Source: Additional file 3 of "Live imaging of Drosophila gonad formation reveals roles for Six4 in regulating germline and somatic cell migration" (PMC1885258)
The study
The authors film living Drosophila embryos by time-lapse fluorescence microscopy to follow the cells that form the gonads: primordial germ cells (PGCs) and somatic gonadal precursors (SGPs). SGPs are specified as three groups on each side of the embryo, in parasegments 10, 11 and 12. The authors compare wild-type and mutant embryos.

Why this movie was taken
In wild type, intermingled PGCs make SGP movements hard to interpret. This is a female embryo homozygous for a strong Hmgcr allele, in which few PGCs reach the mesoderm. It carries Six4-nls-eGFP, a nuclear GFP driven by a Six4 enhancer that labels SGP nuclei (grey/white); the paper does not identify the other labelled cells. Single panel, stages 12–14, a period including germ band retraction. Each frame is a maximum projection of 26 deconvolved wide-field sections 1 µm apart (40× objective); stacks were taken every 90 s. No clock or scale bar is visible in the first and last frames; orientation is not stated.

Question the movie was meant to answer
How do the SGPs move and arrange themselves relative to each other over this period when few PGCs are among them?

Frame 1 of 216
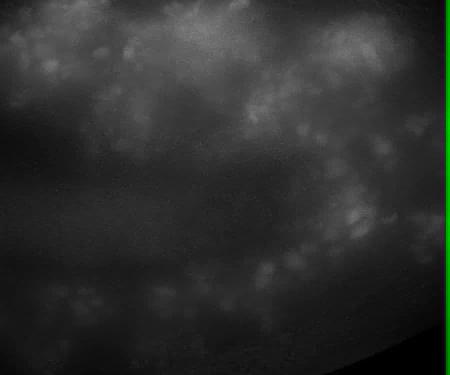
The Drosophila gonad is built from two cell populations: germ cells, which migrate in from the gut, and somatic gonadal precursors (SGPs), mesodermal cells specified as three separate groups on each side, in parasegments 10-12. In wild type, the SGP groups join and then compact with the germ cells into a rounded gonad. Hmgcr, an enzyme of the isoprenoid pathway, is needed in the mesoderm to attract germ cells, so in this mutant most go astray. The embryo therefore tests what SGPs can do largely on their own: whether the groups still meet, and by what movements. As the germ band shortens, tissue carrying the SGPs will also move, so displacement alone will not prove active migration; changes in spacing between neighbouring groups will say more.

At the start, Six4-nls-eGFP labels scattered patches of nuclei rather than one compact gonad. They lie along a curve that bends round near the embryo's edge and leaves a largely unlabelled interior, probably the germ band still extended around the posterior end. A few nuclei in the bend are distinct, but most signal is faint and blurred by depth. Some labelled cells are probably other mesoderm, so I cannot yet assign the three SGP groups.

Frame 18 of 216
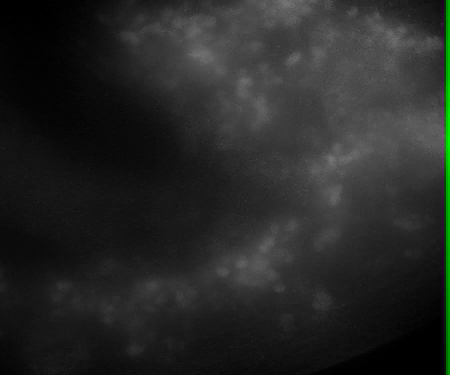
Germ band retraction is under way. Over about 25 minutes, labelled nuclei in the upper limb moved steadily toward the bend, those in the bend travelled round it, and those in the lower limb moved away from it. This shared flow supports an initially extended germ band and suggests the upper limb is dorsal, the bend posterior and the head on the side the upper limb is leaving. The vacated area lost signal because labelled tissue moved out.

In other studies, retraction is driven by germ band cells changing shape and by pulling from the amnioserosa, which this reporter does not show. The putative SGPs are therefore probably being carried with the mesoderm. Patches on the upper limb drew somewhat closer together, consistent with the band shortening, while those around the bend roughly kept their spacing. I see no clear joining of groups yet, and no movement that requires SGPs to migrate actively.

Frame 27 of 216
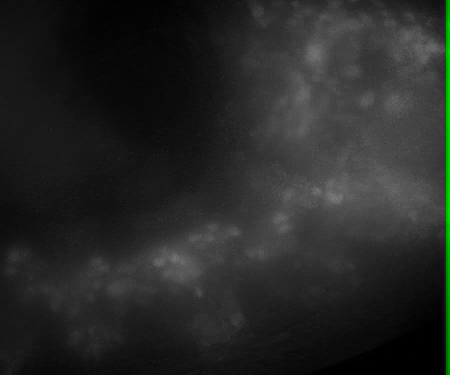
Germ band retraction continues, and over about 13 minutes it moves the labelled cells further round the posterior bend. Two nearby patches on the upper limb swing toward the posterior end and draw somewhat closer, the one nearer the dorsal edge moving about twice as far and overtaking its neighbour. That fits the band turning and compacting as its tip withdraws, probably with some shear between outer and inner tissue.

Below them, small clusters leaving the bend turn from a steep into a shallow line as their segments swing onto the ventral limb. Neighbouring clusters there largely keep their spacing and order, although the gap to a more anterior patch shrinks slightly, by about a tenth. Passive carriage with the mesoderm explains most of this. These clusters could include SGP groups, but I still cannot assign parasegments. The line remains broken into patches, with no clear joining or compaction despite the lack of germ cells around them.

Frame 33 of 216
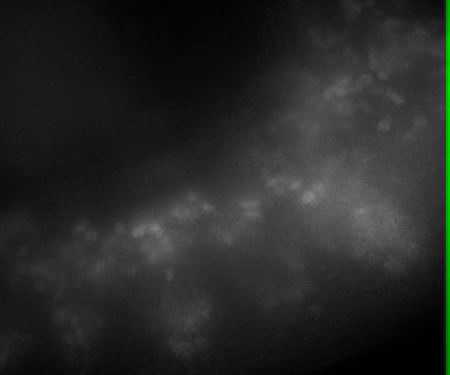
Germ band retraction is still carrying the mesoderm round the posterior bend, now about 9 minutes later. Upper-limb patches sweep toward the posterior end, and the diffuse labelled tissue on the outer side of the bend turns ventrally. Clusters on the ventral limb move anteriorly. Because they also rise dorsally, most strongly away from the bend, their line flattens further. Some of that shared shift could be the whole embryo rolling or drifting.

Changes in spacing are small and uneven. One gap in the middle of the ventral line shrinks by roughly a tenth or more, as does one further anterior, while their neighbours hold or widen slightly. Local tissue shortening would explain this as well as SGPs approaching one another, so it is not yet evidence of active joining.

In the bend, several nuclei become distinct and one lengthens into a thin, oblique shape. It may be stretched by the turning tissue, or simply rotating into view. Its identity is unknown. The candidate SGP clusters remain separate.

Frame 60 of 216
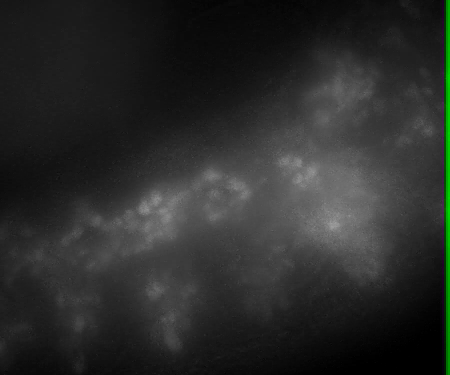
Over about 40 minutes, local rearrangement becomes distinguishable from germ band flow. Outer tissue at the bend still moves ventrally and anteriorly, but the anterior drift of the ventral-limb clusters slows and, about halfway through, turns into a small shared shift posteriorly, perhaps the embryo settling. Across both phases, two middle clusters keep approaching, and a gap that was already shrinking closes by about another third. At first the posterior of the two drifts anteriorly faster than its neighbour; later the anterior one shifts posteriorly farther than the groups around it. With a third, more ventral group they form a loose ring, with another nucleus inside it by the end.

Because the gap to the most posterior cluster widens meanwhile, uniform shortening of the band cannot explain the approach. SGPs moving toward one another, probably through changing cell contacts, would fit; local tissue deformation or different depths collapsed by the projection could also produce it. An unlabelled germ cell might occupy part of the ring, but nothing here shows one.

More anteriorly, nuclei briefly line up as a nearly continuous file linking clusters, which later thins. This is the first convincing local gathering, but not a compact gonad, and parasegment identities remain uncertain.

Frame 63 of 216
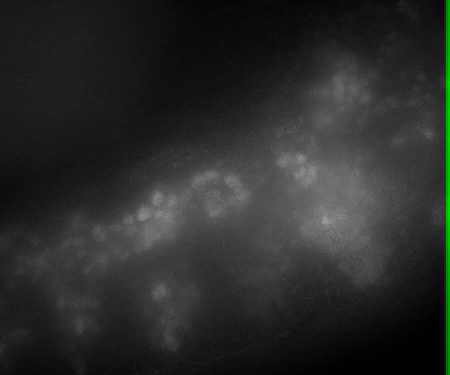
Labelled cells rearrange within their clusters over these 4.5 minutes, while the clusters mostly stay in place. In the loose ring, the dorsal patch spreads anteriorly into a short arc, most clearly in the last 90 seconds. Its cells may be shifting along one another, or another nucleus may have come into focus. The arc brings the ring's edge slightly nearer the next anterior group, but they have not convincingly joined.

In that anterior group, two bright nuclei move apart by about a third, mostly early on, and several neighbours become more distinct. This suggests local cell movement, although changing depth could contribute.

The nucleus I placed inside the ring loses definition almost at once, so it is weak evidence for a cell occupying the centre. The gap to the most posterior cluster barely changes, while a nucleus in the bend edges anteriorly, suggesting that tissue flow continues there. Three separate SGP groups merging remains unproven.

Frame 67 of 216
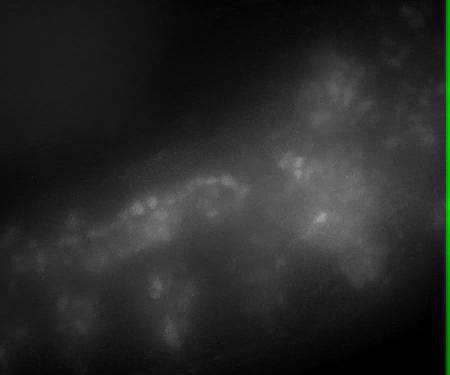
The labelled cells dorsally are lining up, as the broken dorsal edge of the loose ring becomes a thin, nearly continuous arc by the end of these 6 minutes. A faint file of signal now runs from it toward the next anterior group. If these are SGPs, they may be spreading along one another and making contacts between neighbouring groups. Nuclear GFP cannot show those contacts, however, and the whole region hazes over twice on the way, with the arc looking patchy in between, so changing focus may account for some of its continuity. The ring's ventral part loses definition, probably for the same reason.

In the anterior group, the two brightest nuclei turn gradually from a steep to a shallow alignment along the band over the first 4-5 minutes, and end up somewhat closer. Their earlier separation was therefore not lasting dispersal. The most posterior cluster stays put, still separated from the arc, while the nucleus in the bend edges slightly anteriorly. Any joining is so far limited to the more anterior groups.

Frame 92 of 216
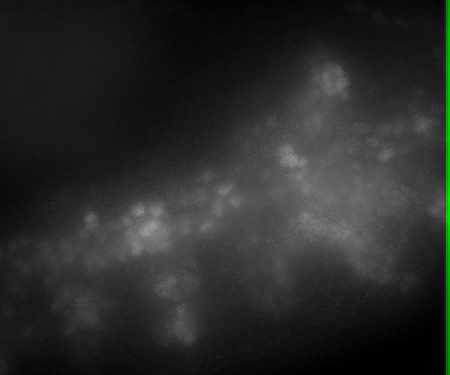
The labelled cells are regrouping rather than fusing steadily, as germ band flow here becomes slow. Over about 37 minutes, the dorsal arc breaks up within the first 6; its nuclei gather briefly into a tighter group, then spread into a loose, oblique scatter. A few reach toward the next anterior group, but the centres of the two groups come no closer. The near-continuous file I described earlier was therefore transient and not evidence of lasting joining.

That anterior group instead becomes a dense cluster with many distinct nuclei, mostly in the first 12 minutes, and stays so. If these are SGPs, they may be gathering with few germ cells present, although cells rising into focus or stronger reporter expression would look similar.

The most posterior cluster tightens but remains separate. The bright nucleus in the bend fades, probably with depth. Near the dorsal posterior end, diffuse signal resolves into a rounded cluster with a dimmer centre. Its identity is unknown, so its shape alone does not make it a gonad.

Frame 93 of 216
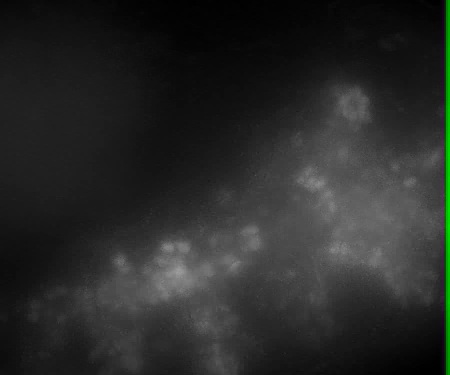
The embryo itself appears to shift and turn slightly within these 90 seconds, so this jump says little about SGP migration. Every labelled group moves posteriorly and ventrally together, including the rounded dorsal cluster. The more anterior groups travel farther ventrally, as expected if the whole embryo rotated by a few degrees. Germ band flow had become slow, and such an abrupt, shared displacement is more likely drift or repositioning than tissue movement.

Relative to one another, the candidate SGP groups barely rearrange. The dense anterior cluster keeps its pair of dorsal nuclei and its distance from the loose scatter behind it. That scatter lies slightly farther from the most posterior cluster, which now shows a short ventral tail, but a small roll that changes depth could produce both. The same roll would explain why some nuclei blur while the dim centre of the rounded dorsal cluster becomes clearer. The groups therefore remain separate, with no new evidence of joining.

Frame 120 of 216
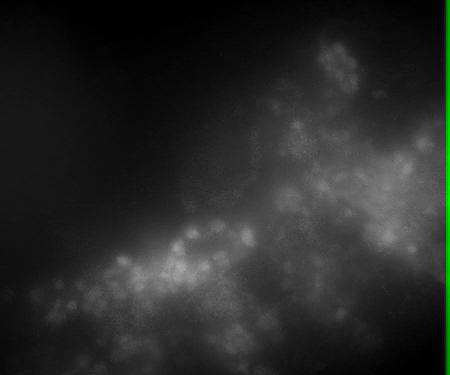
The candidate SGP groups now appear to join, with few germ cells expected among them. In the first 6-14 minutes of this 40-minute interval, the loose scatter organises into an elongated loop of nuclei continuous with the dense anterior cluster, and this link lasts to the end, unlike the earlier file. The loop's posterior tip comes little closer to the cluster. Instead, nuclei fill the dorsal and ventral edges between them, so cells probably spread along one another rather than two compact groups colliding. The dense cluster also blends with nuclei further anterior, although depth could help close that gap. The loop's dim centre may hold an unlabelled germ cell or other mesoderm, but the reporter cannot show which.

The most posterior cluster moves dorsally and loses definition, and its gap to the loop grows by a third to a half. The rounded dorsal cluster also moves dorsally and elongates, so both are probably carried by posterior tissue. That cluster is therefore a weaker SGP candidate. About 20 minutes in, another rounded, diffuse group comes into view just behind and dorsal to the loop's tip, probably rising from depth; its identity is unknown and it stays separate. The joined band is still elongated, not a compacted gonad.

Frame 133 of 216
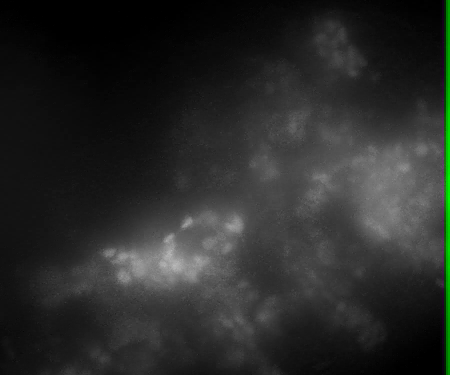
The joined SGP candidates hold together and refine their arrangement, but do not yet compact. Over about 19 minutes the band keeps nearly the same length, so cells are rearranging within it rather than drawing it into a ball. Around the loop, another nucleus appears between its ventral edge and posterior tip by about 10 minutes, making the outline more complete. Two dorsal nuclei lengthen gradually along the rim. Their cells may be flattening around something unlabelled in the dim centre; in wild type, SGPs wrap around germ cells. Nuclei turning on edge would look similar, and no germ cell is visible.

At the anterior end, several nuclei separate out within 6 minutes and remain, while the file beyond them fades late. The edge of the group therefore looks sharper, though the file may only have gone out of focus. This weakens my suggestion that the dense cluster blends into more anterior cells.

The diffuse rounded group just behind the loop moves dorsally and anteriorly, faster than the loop drifts, and its gap to the loop widens slightly. The most posterior cluster, farther dorsally, stays blurred at about the same distance from the loop. Neither is joining.

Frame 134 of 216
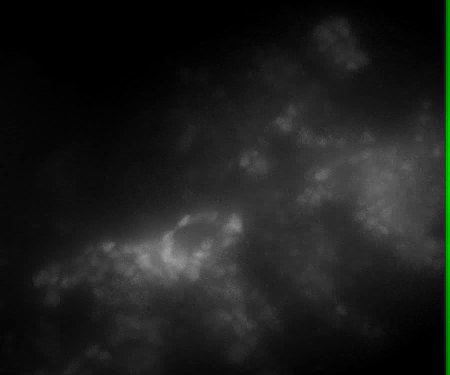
The candidate gonad itself probably does not rearrange here. A change in sampled depth explains most of what differs after 90 seconds, because nuclei sharpen or blur across unrelated tissues at once while the loop keeps its position and size. At this new depth, labelled nuclei form a smoother, almost unbroken dorsal and anterior rim around a clearer oval centre. That strengthens the case for a real unlabelled space or cell there, possibly a germ cell, though its identity remains unseen. The posterior-ventral rim is now less distinct, so the loop's closure there is still uncertain.

The file of nuclei anterior to the joined band reappears with several resolved cells, so the sharper anterior edge I described last time was largely a depth effect. Which of these cells are SGPs remains unclear.

Dorsal patches also resolve into small groups of nuclei and appear slightly more anterior, but newly sampled cells could produce that shift. They remain separate from the loop, and the band has not compacted.

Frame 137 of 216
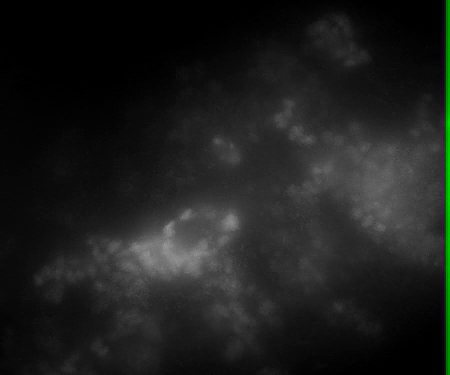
A small group of labelled cells dorsal to the loop is moving independently of the candidate gonad. Over 4.5 minutes it travels steadily anteriorly, and less far dorsally, by about its own width, and stretches from a rounded group into an oblique one. The loop stays almost in place and the more posterior dorsal patches shift much less, so neither whole-embryo drift nor uniform tissue flow explains this. This is the group that came into view behind the loop's tip and was already edging dorsally and anteriorly; it now moves several times faster, so the anterior shift I doubted last time was more likely real for this group. Its cells may be migrating together or riding on deeper tissue, such as moving gut. Its gap to the loop grows slightly, so it is passing by rather than joining.

The loop keeps its size and dim centre. Its smooth dorsal rim breaks into separate nuclei and fades posteriorly, while a nucleus between the ventral edge and posterior tip becomes easier to see. Slight cell rearrangement or changing depth could do both; the band still shows no compaction.

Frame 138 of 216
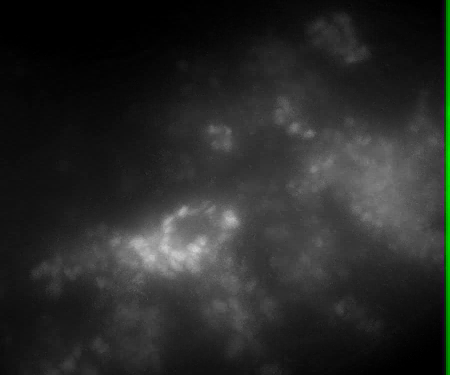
The candidate gonad barely changes over these 90 seconds. The whole image brightens by about a quarter, labelled and unlabelled tissue together, so this is not stronger reporter expression; it makes faint rim nuclei easier to see. The loop keeps its size and dim centre as it drifts slightly dorsally with its surroundings. Its anterior edge is a nearly unbroken chain of nuclei, and thin, oblique ones show along the posterior part of the dorsal rim, so the fading there last time was probably not cells leaving. The nucleus between the ventral edge and posterior tip is harder to see, leaving closure there uncertain. Slender rim nuclei would fit SGPs flattened around an unlabelled cell or space, but nuclei seen edge-on look similar.

The small dorsal group keeps moving away from the loop, now more dorsally than anteriorly. Other tissues shift slightly dorsally too, but less, so some of its motion is independent. It is rounded again, with a dimmer centre, so its earlier stretching was not lasting.

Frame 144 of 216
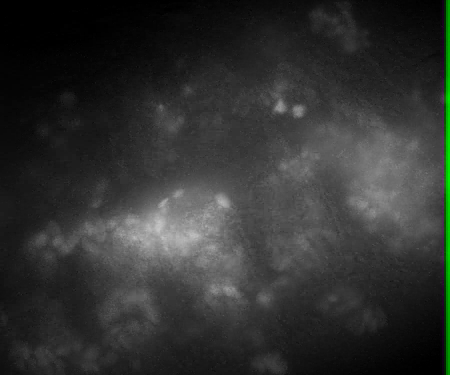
The candidate gonad holds its overall form while nearby tissue moves past it. Over these 9 minutes, the labelled cells forming the loop and anterior file drift dorsally, the file's far end about half as far again as the loop's posterior tip. Posterior tissue shifts less, so the embryo may be turning slightly, or tissue on the flank may be rising. In other embryos, dorsal closure stretches the flank at about this age, but this reporter cannot show it.

The loop's posterior-tip nucleus and two nuclei on its anterior-dorsal rim keep nearly the same spacing, so the loop is not shortening. The front of the dense group lies a few percent closer to the tip, too little to call compaction. The two rim nuclei stay slender through several changes of focus, which supports cells flattened along the rim. The dim centre and ventral nuclei haze over about 6 minutes in, clear, and haze again in the last 90 seconds. Since the whole region blurs each time, this is not evidence of cells filling the space.

The small dorsal group travels steadily anteriorly, well beyond the shared drift. The mostly dorsal step I noted last was only brief.

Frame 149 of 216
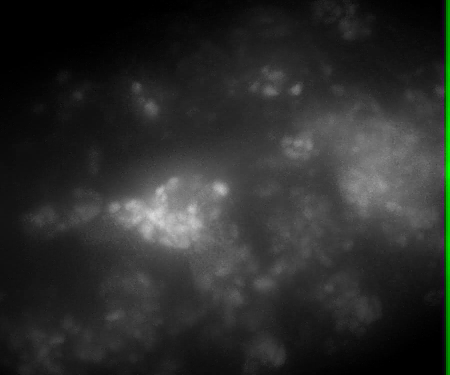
The SGP candidates now read as one bounded cluster, although most of this is nuclei returning to focus rather than cells gathering. Within 3 minutes the dim centre and dense ventral side reappear, so last time's haze was not cells filling the space. A slender single file of nuclei borders the space dorsally, and a thicker mass lies ventrally. A faint nucleus between that mass and the posterior tip recurs, which favours a closed loop. The tip and dorsal rim keep their spacing, so the loop has not compacted lengthwise.

Anteriorly, the cluster tapers to a distinct nucleus, while the file beyond dims and looks separate by the end. Those cells may not belong to the gonad, though depth could exaggerate the gap.

Dorsal drift now involves ventral, posterior and dorsal tissues alike, so the embryo rolling or shifting explains it better than the flank rising. The small dorsal group still outpaces this drift anteriorly, stretching into two main clumps, so it is probably moving on its own or with deeper tissue.

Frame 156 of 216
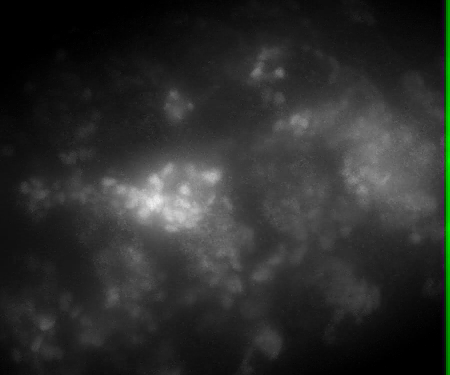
The SGP candidates rearrange subtly inside their cluster, whose length shrinks by only a few percent over about 10 minutes. One distinct nucleus at the inner edge of the dense ventral mass edges gradually into the dim centre, by only about half its own width, relative to the dorsal rim, the posterior tip and the ventral mass alike. In the last 3 minutes, nuclei also become visible along the dorsal rim near that tip, so the space now looks smaller and divided. Cells may be moving inward, as in early compaction, or lying over an unlabelled cell at another depth; the projection cannot separate these.

Anteriorly, faint nuclei again bridge the gap to the file, so the boundary I described last time is unreliable. Dorsal drift is larger at the file than in posterior tissue, consistent with the embryo turning.

The small dorsal group reverses, moving steadily posteriorly and rounding up. Its earlier anterior travel was therefore not sustained directed migration; carriage on moving deeper tissue is more likely.

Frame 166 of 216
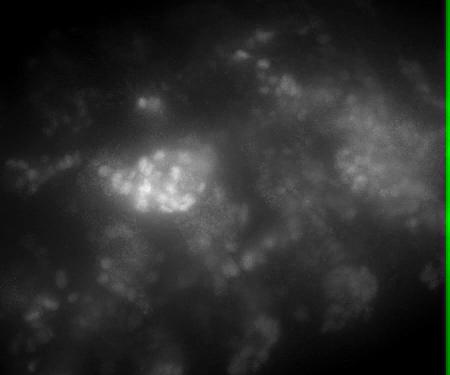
The SGP candidates settle into a more bounded, rounded cluster, with slight tightening at most. Over 15 minutes, the nucleus that moved into the centre keeps its place relative to the anterior-dorsal rim, so its inward move was not transient but has not continued. The anterior taper lies slightly closer to this nucleus, by under a tenth. That would fit early compaction by cells increasing contact, but small tilts could do the same. The posterior-dorsal tip blurs gradually, so total length is unreliable.

Anteriorly, the file draws into a thin line and moves farther anteriorly and dorsally than the taper. A gap opens by about 7 minutes and persists, so these cells probably are not joining the gonad, although rolling and depth have altered this boundary before.

The small dorsal group moves anteriorly again for about 7 minutes, then stalls; this back-and-forth still favours carriage on deeper tissue. The more posterior dorsal ring spreads into an oblique chain in the last 3 minutes, perhaps partly from changing depth.

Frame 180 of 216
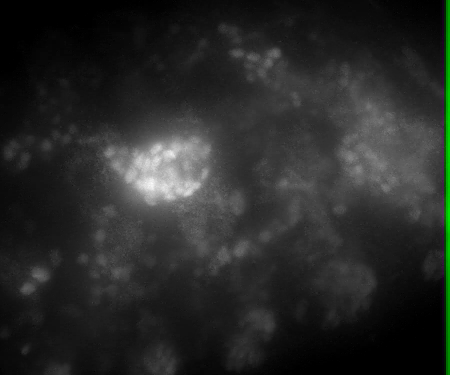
The small dorsal group of labelled cells now reaches the candidate gonad. Over the first 7-8 minutes it moves steadily ventrally and posteriorly onto the dorsal rim, first forming a bump that merges into the outline by about 13 minutes and does not re-emerge as a distinct group. My earlier reading that it was passing by may be wrong: these could be stray SGPs joining late. But it blurs and loses about half its signal as it approaches, while rim nuclei stay sharp, so it probably lies at another depth, and faint, blurred signal remains just dorsal to the rim. With its earlier back-and-forth, this still allows cells on deeper tissue passing behind the cluster.

The cluster becomes a smoother oval with an anterior taper, but its length barely changes, so cells are probably rearranging into a rounded border rather than shrinking the whole. By the end, nuclei resolve along most of the posterior rim around a dim interior, with slender ones posterior-ventrally, supporting a closed loop around something unlabelled.

The anterior file breaks into separate nuclei, and faint signal again bridges its gap to the taper, so their separation remains unproven. The posterior dorsal chain regathers, so its spreading was temporary.

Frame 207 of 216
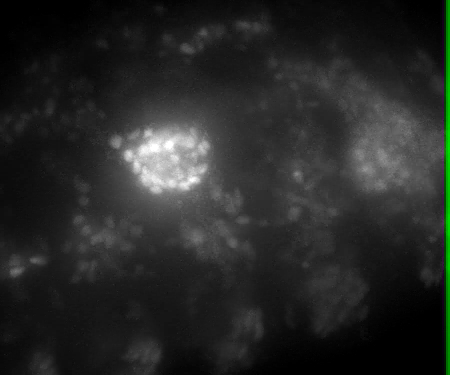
The SGP candidates now compact into a rounded body, consistent with gonad coalescence proceeding with few germ cells. Over about 40 minutes, the anterior taper draws in, mostly in the first 13-20 minutes, while the posterior edge stays put: the main cluster shortens by about an eighth and its dorsoventral width barely changes. Cells probably increase contact with one another and pack into a smoother outline. One nucleus from the taper is left just anterior to the body and stays there; it may be a lagging SGP or a cell that does not belong.

In the last 15 minutes, beaded nuclei resolve around nearly the whole rim, with others crossing the interior between dim patches. SGPs around a few unlabelled germ cells would look like this, though sharper focus contributes and none is visible.

The small dorsal group has not re-emerged as a distinct group. That allows its having joined, but faint, blurred signal persists just dorsal to the rim, so it may instead lie behind, out of focus. The anterior file fades and shifts dorsally without joining. The posterior dorsal chain stretches into a long row and moves anteriorly, so its regathering was temporary and it is probably not gonadal.

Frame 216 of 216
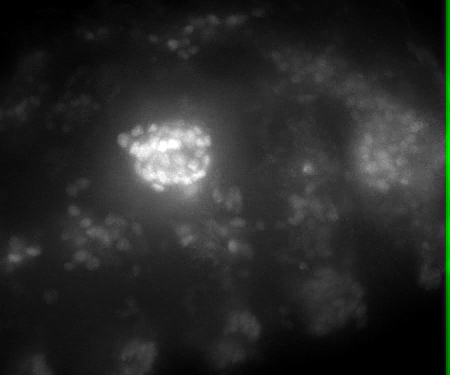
The SGP candidates hold their rounded, compact form, so coalescence has slowed to local adjustments. Over about 13 minutes the body keeps nearly the same length and width. The nucleus left at its anterior end moves with it and comes slightly closer, ending against the anterior edge in line with a short chain of nuclei along the anterior-dorsal rim. This makes a lagging SGP being drawn in more likely than a cell that does not belong, though the shift is small.

The rim stays beaded with nuclei and dim patches recur inside, most clearly posterior-dorsally, which fits SGPs enclosing unlabelled cells. A ventral nucleus bulges slightly by the end, so the border is still adjusting.

With few germ cells expected among them, the candidate SGPs first linked into an elongated band, rearranged within it while it slowly shortened, then rounded up. This supports a large somatic contribution to gonad assembly, but the original three parasegmental groups could not be traced, and a few germ cells may have helped.

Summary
Somatic gonadal precursors (SGPs) are mesodermal cells that must link across segments and then pack together with germ cells. In this Hmgcr mutant few germ cells are expected among them, so the movie shows largely somatic behaviour. Over the first 45-50 minutes, germ band retraction carried scattered Six4-nls-eGFP patches round the posterior bend, mostly passively. Two neighbouring candidate clusters nevertheless roughly halved their gap between about 25 and 90 minutes while the gap behind them widened, which uniform tissue shortening cannot explain. They then formed files and arcs that broke up. From about 145 minutes, a loose scatter of nuclei became a loop continuous with a dense anterior cluster, and this link lasted. From about 200 to 240 minutes the elongated band slowly shortened, by about a fifth, as nuclei rearranged within it. From about 270 to 285 minutes the anterior taper drew in and the cluster rounded up. It held that form to the end, at about 5.4 hours, probably through increased SGP-SGP contact, which a nuclear marker cannot show.

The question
The movie answers this partly. Candidate SGPs did not simply collide as compact groups. They approached locally during and just after retraction (frames 18-60), made transient files (60-92), joined as nuclei filled the edges between groups (92-120), and compacted mainly along the anterior-posterior axis in two steps: a slow shortening (133-160) and, after a pause, drawing in of the anterior taper (180-190). Frames 63, 133, 149 and 216 show the main states. With few germ cells expected, SGPs can probably do much of this themselves; in embryos lacking all germ cells, SGPs are reported to complete coalescence [PMC3530444]. The three parasegmental groups could not be identified at the start or followed through retraction, so the movie does not show which group moved toward which. Depth changes, embryo rolling and any unseen germ cells also limit the conclusion.

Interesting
Dim patches bordered by nuclei, some slender, persisted from the loop stage into the final body. SGPs may enclose a few stray germ cells, or form a rim around unlabelled somatic cells or space. I am fairly sure of the pattern, but not of its contents. A germ-cell marker with a membrane label, and embryos lacking all germ cells, would distinguish these.

Compaction was directional: the body shortened by roughly a third between frames 133 and 216, while its dorsoventral width changed little. In wild type, anterior and posterior SGPs move toward the middle, and E-cadherin is needed for compaction [PMC3530444]; here the late step came mostly from the anterior end. Adhesion or contractility may act along the long axis, or cells may pile up in depth. I am moderately sure, since tilt affects length. Three-dimensional tracking and reduced E-cadherin or myosin activity would test it.

A small group came into view behind the loop's tip at about 160 minutes, moved away dorsally, wandered back and forth, then merged with the gonad outline at about 250-270 minutes, blurring and dimming as it arrived. It could be stray SGPs recruited late, or cells on moving gut passing behind. My confidence is low; photoconverting the group and identifying it with SGP and gut-muscle markers would decide.

